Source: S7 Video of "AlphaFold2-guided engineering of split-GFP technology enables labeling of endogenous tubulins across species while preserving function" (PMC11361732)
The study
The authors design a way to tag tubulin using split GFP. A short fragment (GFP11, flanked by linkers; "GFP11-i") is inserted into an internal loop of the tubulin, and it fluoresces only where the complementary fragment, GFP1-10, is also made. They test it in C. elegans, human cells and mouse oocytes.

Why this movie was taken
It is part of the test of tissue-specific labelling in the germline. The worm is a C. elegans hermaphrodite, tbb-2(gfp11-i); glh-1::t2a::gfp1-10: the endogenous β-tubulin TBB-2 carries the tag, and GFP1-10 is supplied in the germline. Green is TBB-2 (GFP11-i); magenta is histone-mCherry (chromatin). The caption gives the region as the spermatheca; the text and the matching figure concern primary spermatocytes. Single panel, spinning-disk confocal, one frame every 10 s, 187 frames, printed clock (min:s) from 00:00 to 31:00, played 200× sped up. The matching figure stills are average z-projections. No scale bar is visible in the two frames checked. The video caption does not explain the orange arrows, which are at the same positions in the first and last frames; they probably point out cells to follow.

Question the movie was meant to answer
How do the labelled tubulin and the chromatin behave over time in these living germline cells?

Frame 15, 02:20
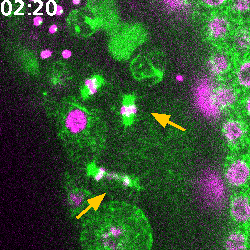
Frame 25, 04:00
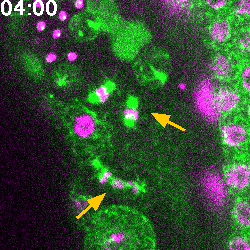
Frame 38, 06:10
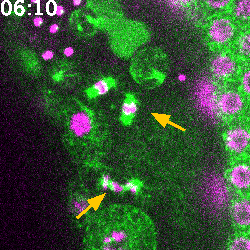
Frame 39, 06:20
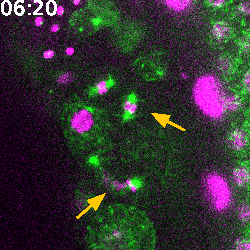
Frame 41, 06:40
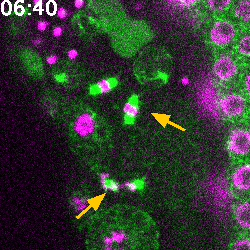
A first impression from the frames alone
Large lagging chromatin mass in anaphase I is later taken into one sister's meiosis II plate. Frames: as the sets separate (01:30-04:00), chromatin carrying about as much histone as one set stays midway. It breaks into pieces, and between 10:50 and 11:30 a large piece slides along the nearer half-spindle into that plate, while small pieces remain between the spindles. Known: a lagging unpaired X is expected in XO males, and paired Xs in hermaphrodites should not lag this long (PMC7101234). Inference: several chromosomes mis-segregated in meiosis I and the next spindle captured them within about 10 min, giving unequal sisters. Tagging or light damage could be the cause. There is one such cell, in a mostly single-plane view.

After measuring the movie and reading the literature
Lagging chromosomes in a him-5 worm spermatocyte
In the one worm sperm precursor whose first division was filmed, about a third of the visible chromatin was left behind and one piece of it joined a daughter's second division about ten minutes later, but the histone-marked strain in the paper's table carries him-5(e1490), a mutation known to leave X chromosomes unpaired, so some lagging is roughly what one would expect.

The deciding tests, the same imaging without him-5, an X marker and z-stacks, could not be run; the cause below is inferred.

The event is real, in one cell. In the only first division filmed, the two chromosome sets part at about 01:20, leaving chromatin stretched between them. It condenses, and by 04:00-06:10 left, middle and right hold 34.5, 34.5 and 31.0% of the histone signal (15 frames). Bright pixels are clipped, more in the left set than in the middle, so the middle share is probably overstated. The mass then breaks up. Between 10:40 and 11:30 one piece travels along the near half-spindle into the left plate, whose signal rises from about 14,000 to about 19,000-24,000 units. Two, at times three, dots do not join: they stay between the sister spindles, about 20% of the signal.

A second, partial instance was not listed by the first reader. At the start, a stray piece between the upper two spindles joins the right-hand plate in the first minute. Those two later divide together and cleanly, so I infer they are sisters; their first division was not filmed.

The claim of unequal sisters is not secure. Left over right is 1.21 overall, but 1.09 where the right plate is brightest; the upper pair is 0.97.

The missing piece is the genotype. The caption gives the tubulin tag and germline donor, but the one listed strain that also has histone-mCherry, GOU5356, carries him-5(e1490). Loss of him-5 leaves univalent X chromosomes in nearly all oocyte nuclei. Unpaired chromosomes lag in spermatocyte anaphase I, including in XX hermaphrodites (14/20 in him-8), whereas wild-type hermaphrodites recover by mid anaphase. So wild type is the wrong comparison, and lagging is expected if him-5 acts similarly in these spermatocytes, which I could not find shown.

Quantity and timing do not fit neatly. Two X chromosomes should be about 18% of the DNA, not a third, so autosomes may also lag; and the nearest paper I opened (PMC7101234) describes the X resolving within anaphase I. What is left as new is one followed cell with late capture. Tag or light effects are not excluded: the upper piece was present at frame 1, and the other movies look clean but hold no spermatocytes.

S7B shows this cell with chromatin between the sets, yet the text calls the division concordant with earlier work. If GOU5356 was filmed, S7 should not be read as wild-type spermatocyte meiosis.

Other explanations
1. Several chromosomes, including autosomes, lag (him-5 plus a wider break/crossover deficit, or tagged-tubulin weakness): about 25%. For: 34.5% of signal, and two or three leftover pieces beyond the one captured. Against: unequal saturation, focus and decondensation distort the share. Untested without z-stacks and markers.
2. Tagged tubulin alone: about 5%. For: TBB-2 is labelled in these spindles. Against: embryonic lethality 5.3% vs 2.7% and brood 221 vs 243 under tbb-1 RNAi (both slightly in the tag's disfavour); no obvious lagging in S6, S8, S9. None tests spermatocytes.
3. Light damage or anaesthetic: about 5%. For: 200 ms at 30% laser, levamisole, 31 min. Against: lagging starts about 80 s in, the upper stray piece is there at frame 1, and the later anaphase II of 2 of 2 upper spindles is clean. Light before the recording is unknown.
4. Normal slight delay: about 3%. Wild-type hermaphrodites show an initial delay in 5/10, gone by mid/late anaphase; here chromatin remains until meiosis II.
5. Overlapping neighbour or angled plate: about 2%. Against: continuous tracking from one plate.

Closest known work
Nearest, PMC7101234 (opened): live imaging with beta-tubulin::GFP and histone::mCherry; unpaired X or autosome V lags in spermatocyte anaphase I, including XX him-8 and zim-2 hermaphrodites; five unpaired autosomes give a massive middle signal. Same: lagging in spermatocyte anaphase I of a worm with an unpaired-chromosome mutation. Differs: him-5 was not among the genotypes in the passages read, and its X resolves to one side in anaphase I. Left as new: 1 cell in which a piece joins a plate only in meiosis II.
PMC13016608 (opened): him-5 nulls give univalent X in almost all diakinesis nuclei; oocytes, no spermatocyte movies in passages read.
PMC5144962 (opened): X crossover control; nothing on sperm segregation in passages read.
PMC11651637 (opened; abstract): weak checkpoint in worm spermatocytes, which would let division proceed with laggards; nothing on lagging in the passages found.
PMC9713428 (abstract only): lagging X chromatids in Auanema XX spermatocytes, another species.
PMC4412107 (abstract only): univalent X lags in female anaphase I.

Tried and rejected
Frame splicing or repeats (none; one focus jump). Angled normal set (rejected by tracking). Lasting inequality between sisters (not secure: 1.21 overall, 1.09 with the right plate in focus). The same look at the upper pair's anaphase II found no laggard in 2 of 2 spindles. Searches for him-5 in spermatocytes found nothing direct. An XO male was considered because him-5 strains produce males, but the text says hermaphrodite and one X would be an even smaller share of the signal.

